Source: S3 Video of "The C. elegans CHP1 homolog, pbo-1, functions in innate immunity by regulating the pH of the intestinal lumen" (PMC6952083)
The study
The authors feed C. elegans a pH-sensitive dye, KR35, and film the intestine of wild-type worms and of mutants in proton-handling genes, on ordinary food or on pathogenic bacteria, to ask how intestinal pH relates to survival of infection.

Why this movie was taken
It is part of the comparison of genotypes on non-pathogenic food (E. coli OP50). One freely moving young adult pbo-4(ok583) mutant is shown; PBO-4 is a Na+/H+ exchanger of the intestinal cells, needed for the posterior body contraction of the defecation cycle. KR35 (10 µM, fed 15-30 min) fluoresces more when acidic. Single panel, rainbow heat map: black is least intense (low acidity), red most intense (high acidity). Fluorescence stereomicroscope, acquired at 10 frames per second; the printed clock runs from 00:02:10 to 00:02:40 (read as h:min:s). Scale not given. A pause and an arrow were added in editing.

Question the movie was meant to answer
How does KR35 signal vary along the intestine and over time in a pbo-4 mutant?

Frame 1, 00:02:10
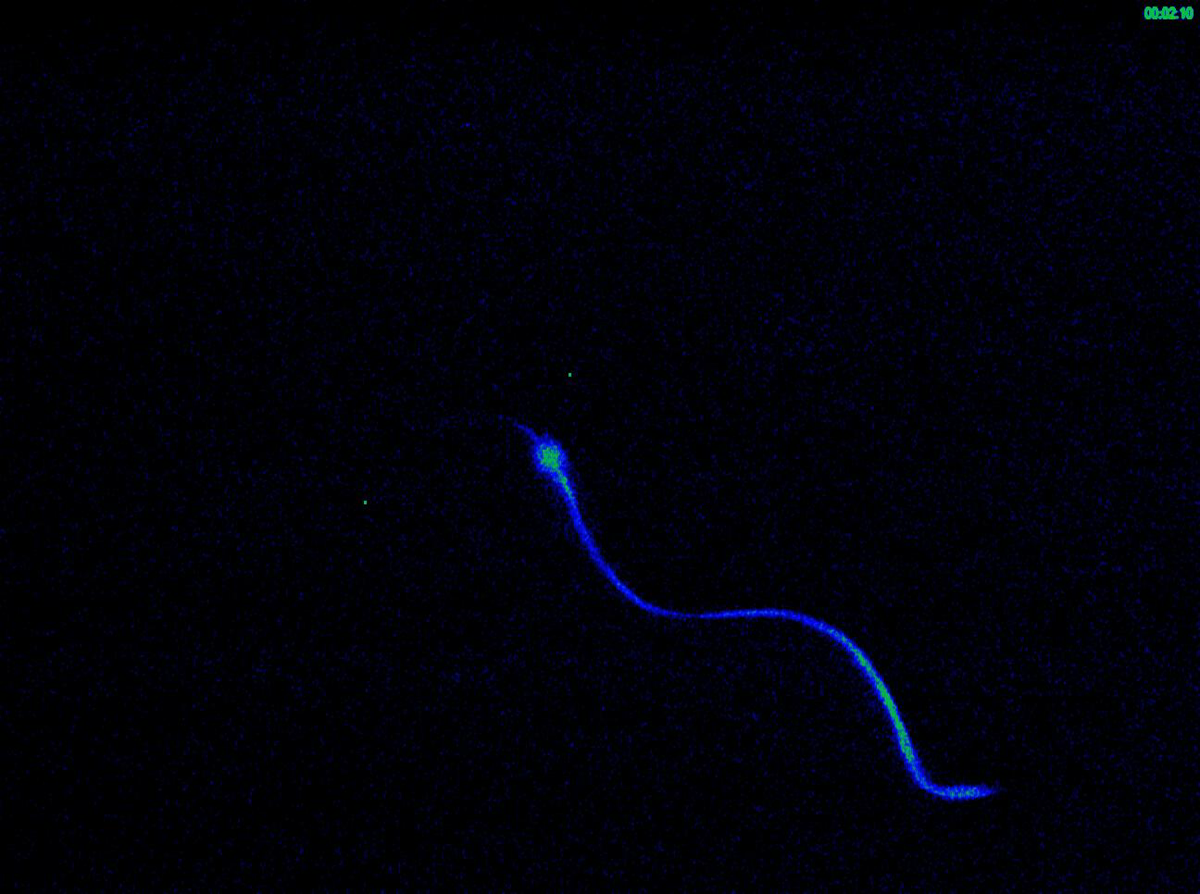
The intestine is a tube of 20 epithelial cells around a lumen that the pharynx fills with bacteria. Known work shows that apical V-ATPases, including VHA-6, acidify this lumen, and that roughly every 45-50 s in wild type an IP3-receptor-dependent calcium wave runs from posterior to anterior through the cells and times defecation. PBO-4 then exports protons basolaterally, and these activate PBO-5/PBO-6 receptors on body muscle to drive the posterior contraction. Wild-type KR35 studies also describe a brief acidic transition that reaches the anterior lumen during each cycle. This movie asks how luminal acidity is distributed and changes when PBO-4 is missing.

The gut is now unevenly acidic. KR35 reports moderate acidity in a rounded anterior pocket, probably the lumen just behind the pharynx, since a faint thread, perhaps dye in the pharyngeal lumen, leads into it. Signal is low through the midgut and rises again along the posterior gut, but nowhere reaches the top of the scale. Acid pools at both ends would fit, yet a wider lumen or more dye would also brighten these regions. One frame cannot place the worm in its cycle, and the 30 s clip may not span a whole one.

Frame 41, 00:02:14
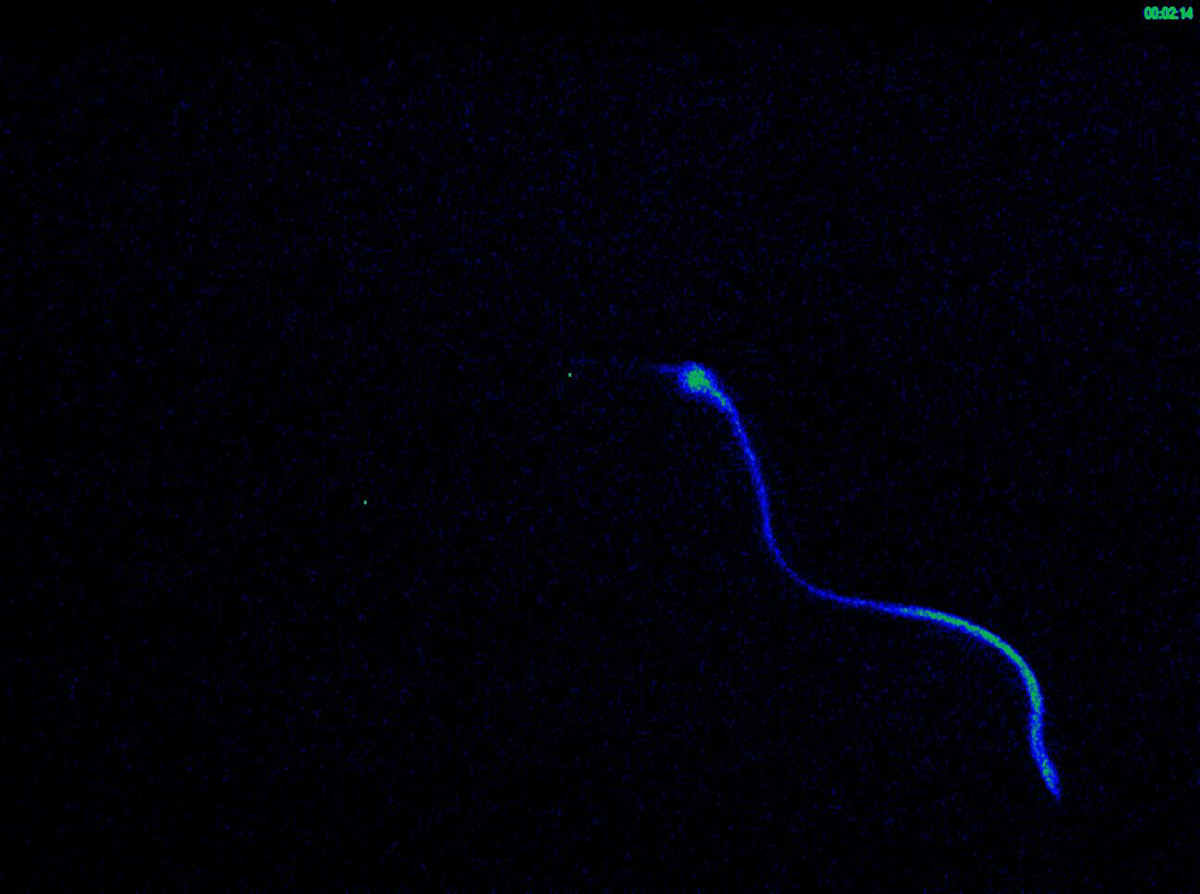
The mutant's gut holds its two-ended acid pattern for about four seconds, with no sign of a defecation-cycle proton transition. KR35 remains moderate in the anterior pocket, low through the midgut and moderate again in the posterior gut. Neither end visibly spreads toward the other, and the brief dimming partway through coincides with motion blur, so it is not a pH change.

Meanwhile the body bends in repeated undulations, so motor neurons and body-wall muscle are working without PBO-4. This fits its known role in the intestinal signal for posterior contraction rather than in locomotion. The pattern stays with the same gut regions as the bends pass, which argues against posture or focus creating it, though lumen width and dye amount could still contribute. Probably apical proton pumping and buffering or leak are near balance between cycles. No posterior contraction is evident, but the interval is too short to show that one was missed.

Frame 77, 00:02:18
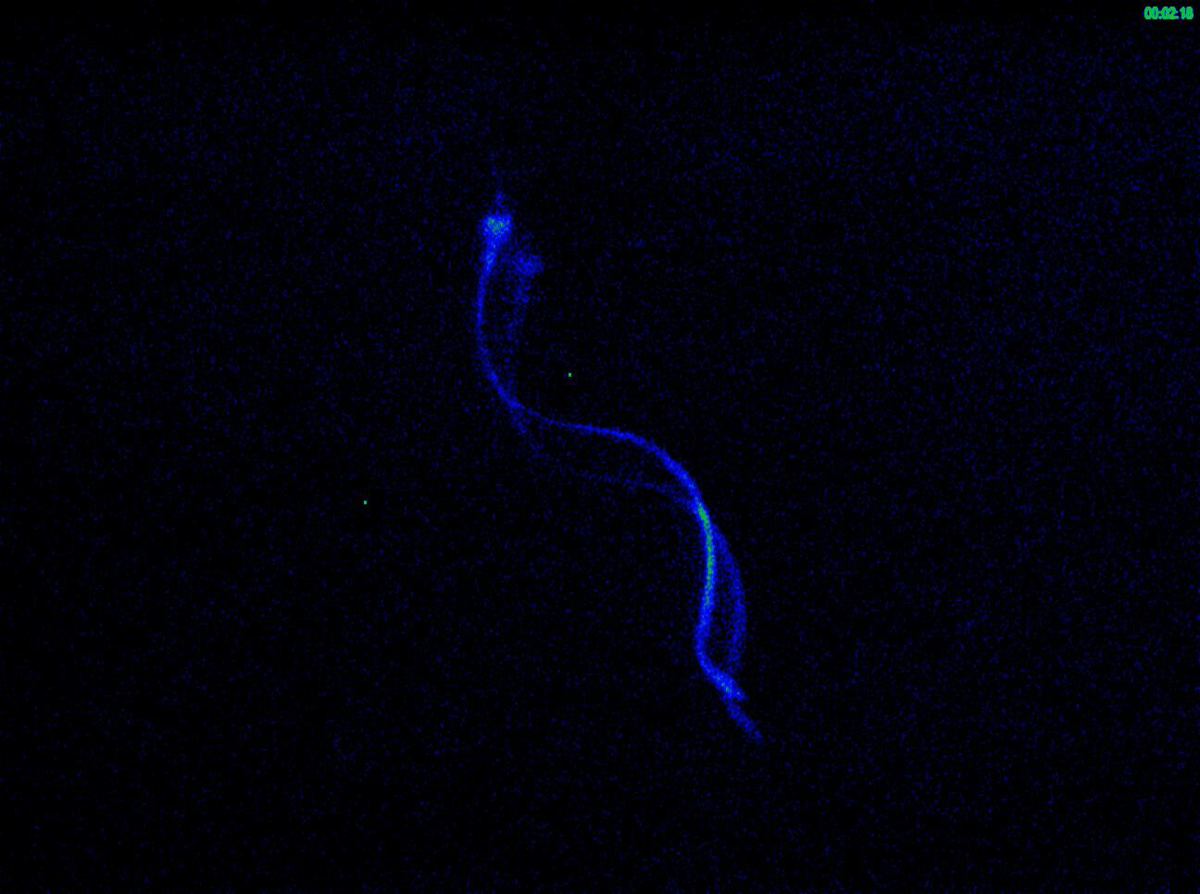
The mutant's gut keeps its uneven acidity for another four seconds, again with no proton transition. In the sharp views KR35 stays moderate in the anterior pocket, low through the midgut and moderate along the posterior gut. No bright front travels between the ends. The weaker signal at 00:02:18 comes with a doubled image of the moving worm, so it does not show lumen pH rising.

The posterior signal is strongest in a stretch just ahead of the tail and weaker toward the rectal end, so acidity probably does not simply increase toward the anus; less dye or a narrower lumen there could give the same profile.

Swings of the body do not visibly push the signal along the gut, which suggests that locomotion alone mixes the luminal contents little over seconds. About eight quiet seconds fit the interval between defecation cycles, when pumping and leak are probably balanced, and so cannot yet show whether losing PBO-4 alters the transition.

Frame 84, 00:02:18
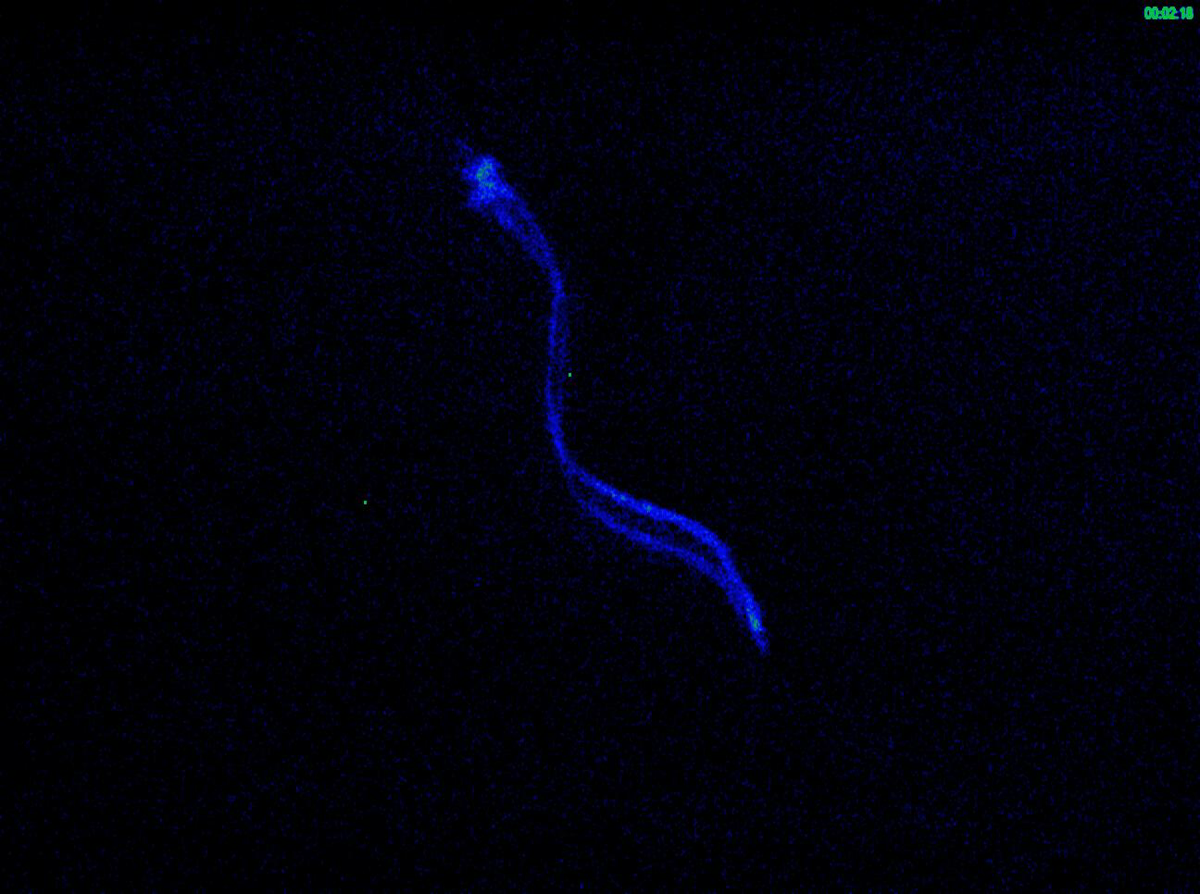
The mutant's gut keeps its resting acid pattern through this fraction of a second while the worm crawls forward, head leading. Whenever the body is sharp, KR35 is again moderate in the anterior pocket and the short stretch of lumen behind it, low through the midgut and moderate along the posterior gut. The weaker signal at both ends of the interval comes with a doubled image of the moving worm, so it is not proton loss.

The posterior acid stretch starts fairly abruptly behind the midgut and keeps that front edge as the bend passes through it. Acid contents are therefore not visibly spreading forward, perhaps because the narrow midgut lumen limits mixing or because pumping and buffering differ locally; uneven dye remains possible. The earlier note's decline toward the rectal end needs qualifying, because a small moderate patch also appears near the tail tip. This interval is too brief to judge the defecation cycle.

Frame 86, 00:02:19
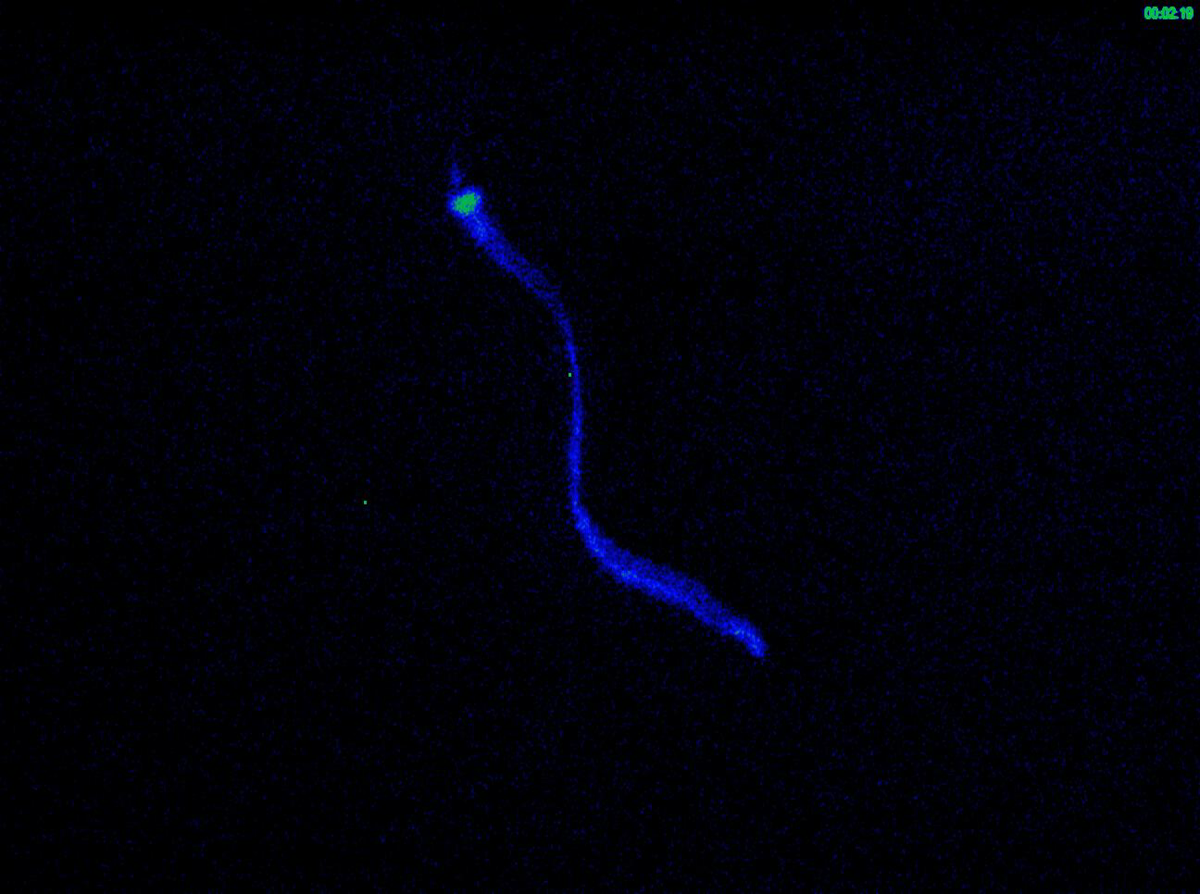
The mutant's gut shows no convincing proton transition over this fraction of a second. KR35 rises to moderate in the anterior pocket while the posterior gut falls to low, which could be misread as acid moving forward. However, the midgut stays low with no front crossing it. The pocket only regains its earlier level as the head sharpens, whereas the posterior signal is smeared across the moving body.

Body bends continue to shift toward the tail, so the locomotor muscle is still passing its wave along the body. The acid pocket keeps its place behind the faint, probably pharyngeal thread as the head swings, which suggests that it belongs to the anteriormost lumen, where local proton pumping, trapped dye or a wider lumen could each hold the signal. About nine seconds without a transition still fits the interval between defecation cycles.

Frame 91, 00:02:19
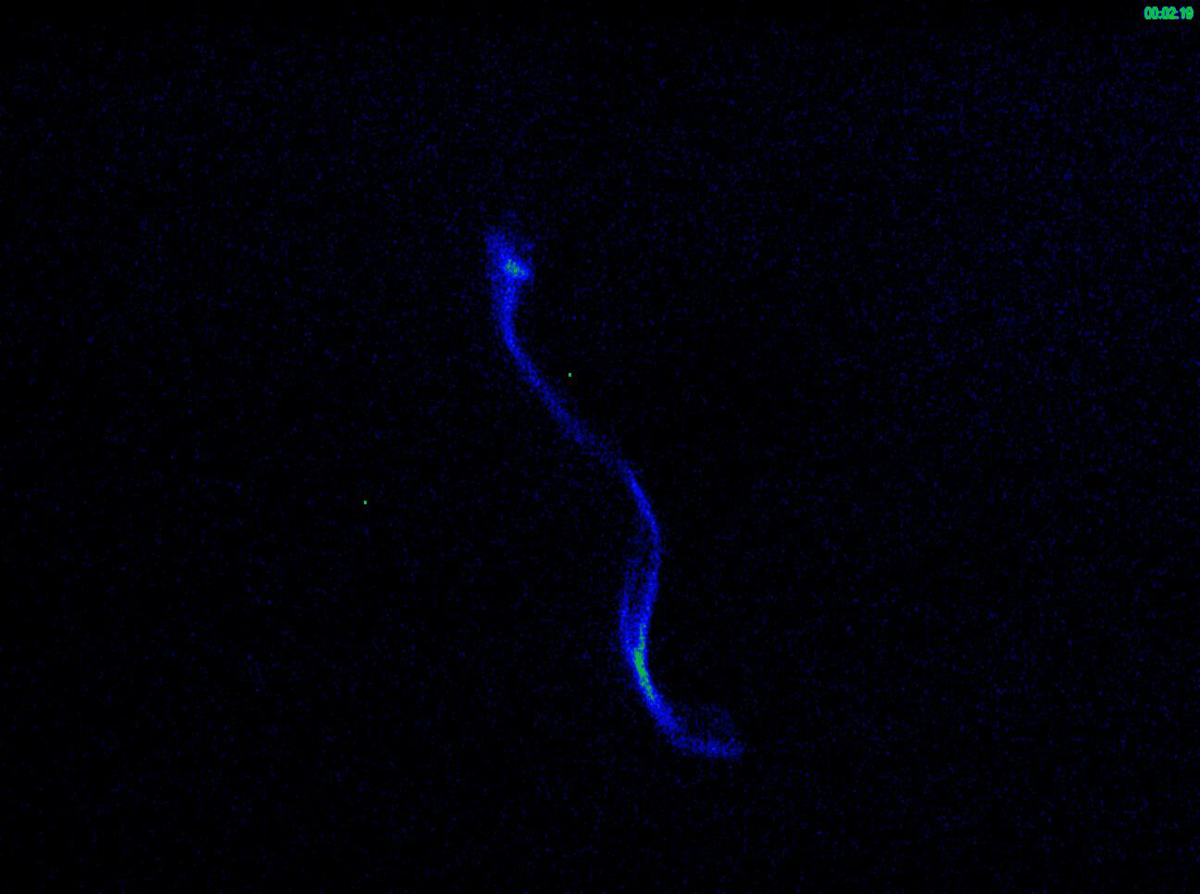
The mutant's gut keeps its two-ended acid pattern through this half second, and the posterior recovery is not a new acidification. When the body sharpens, KR35 is moderate again along the posterior gut, confirming that the preceding fall was motion smear. The same explains the shrunken anterior signal now. The peak that remains is in the posterior bend, where the gut is least smeared, so it does not mark a local proton release. The midgut stays low, and no front crosses it.

The bends keep travelling from midbody toward the tail, the pattern of forward crawling, so the body's tailward displacement is probably the stage being recentred rather than a reversal. Locomotor circuits and body-wall muscle are therefore still driving an ordinary wave, with no distinct posterior shortening. The gut is probably still between cycles, with pumping and leak balanced, although gradual changes would not show in half a second.

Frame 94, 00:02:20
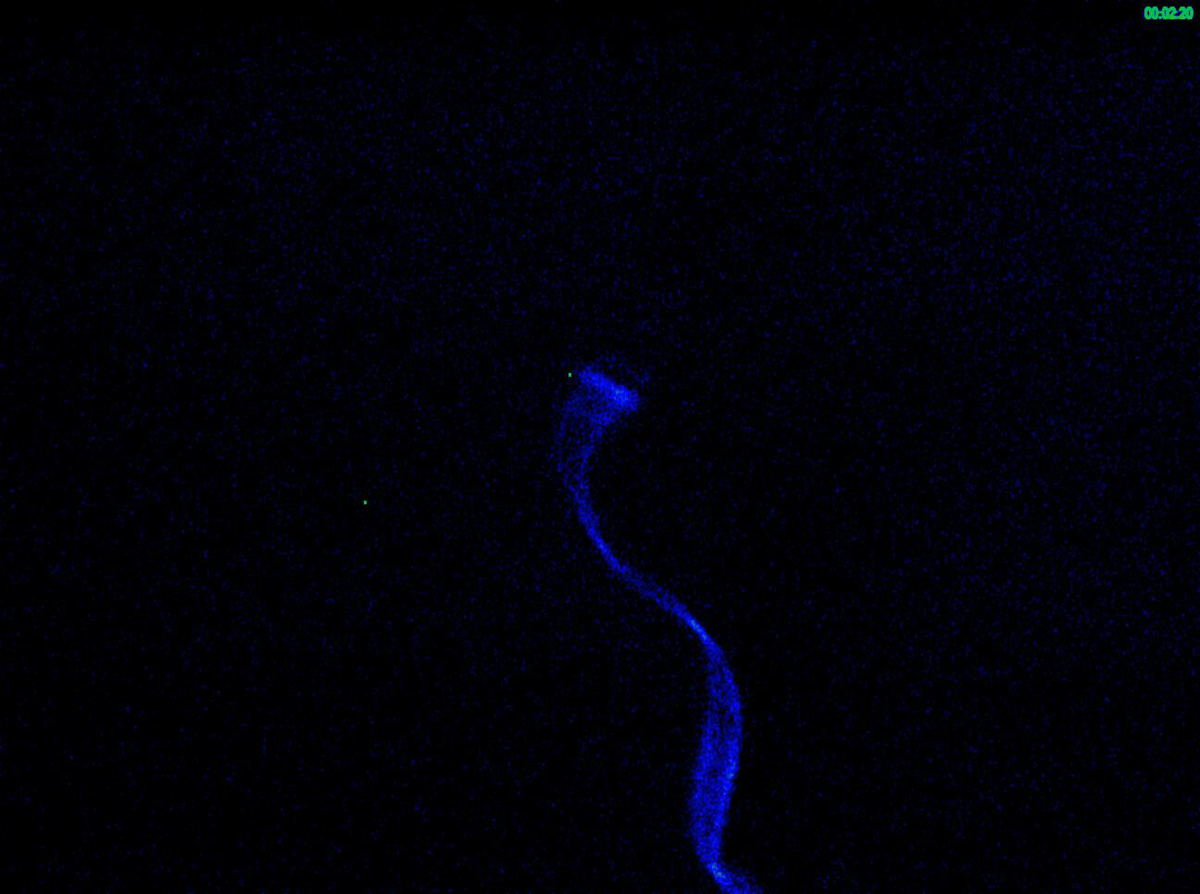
The mutant's gut probably stays in its resting acid state over this third of a second, although KR35 ends low along all of the gut still in view. Both the anterior pocket and the posterior gut read moderate just before this, while the midgut stayed low, and they then dim together as the body image doubles. Luminal protons would have to be neutralised at both ends within about a tenth of a second, whereas known defecation-cycle pH transitions take seconds, so motion smear explains the loss better. No acid front crosses the midgut.

The body bends move farther from the head even as the whole worm shifts tailward. In a reversal they would travel toward the head, so this strengthens the reading of forward crawling on a shifting stage and again shows body-wall muscle working without PBO-4. The tail has now left view, so a posterior contraction at this moment could not be assessed.

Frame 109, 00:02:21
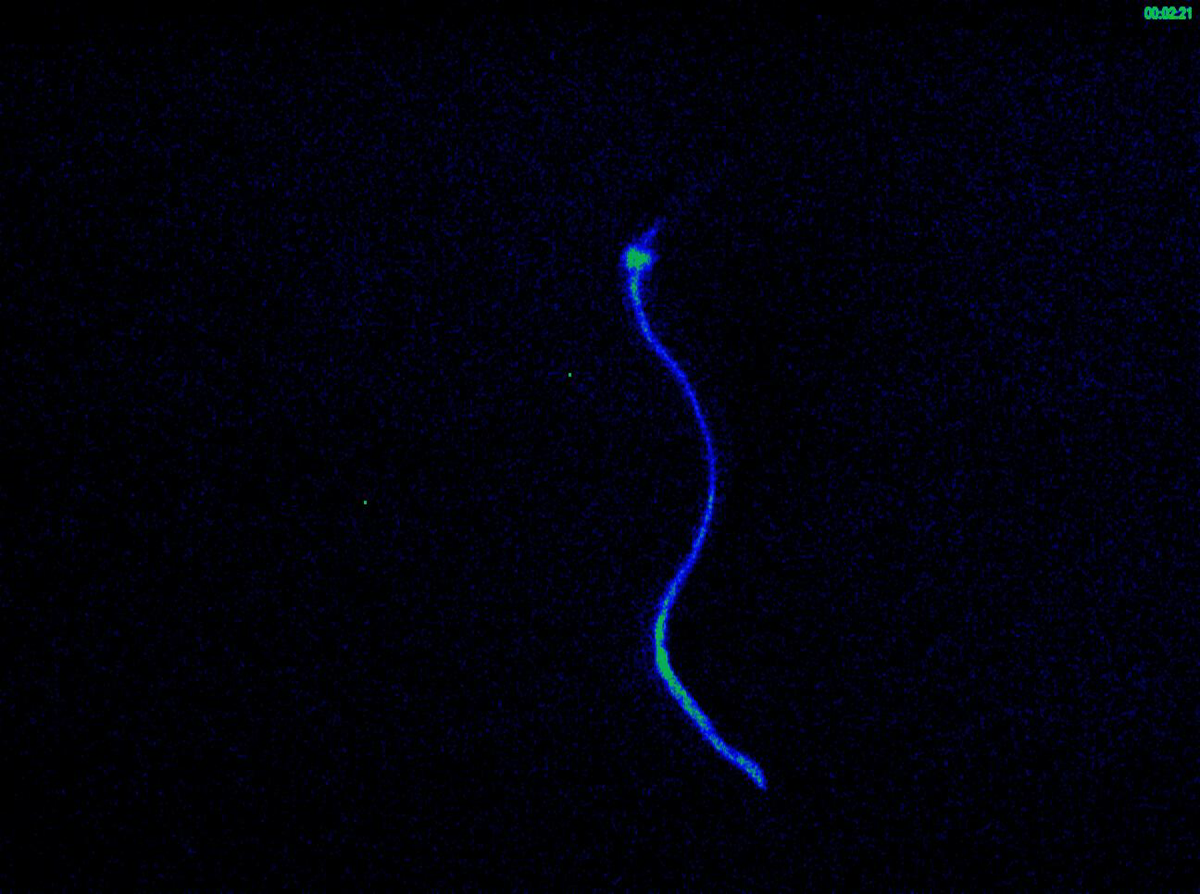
The mutant's gut regains its two-ended acid pattern within about a tenth of a second, too fast for a luminal pH cycle, so the preceding dimming was motion smear, as suspected. Over the next second or so KR35 stays moderate in the anterior pocket and along the posterior gut and low through the midgut, with no front crossing it. The posterior stretch ends slightly patchier, a change too small to separate from flicker.

As the worm advances, its bends pass tailward until the posterior gut curves the opposite way, yet the same stretch keeps its acid signal. This strengthens the case that the pattern belongs to that gut region, through local pumping, lumen width or dye load, rather than to muscle squeezing on one side.

With the tail back in view, the body shows no distinct posterior shortening. Because no acid transition accompanies it, this probably reflects the interval between cycles, and does not yet demonstrate a contraction missed for lack of PBO-4.

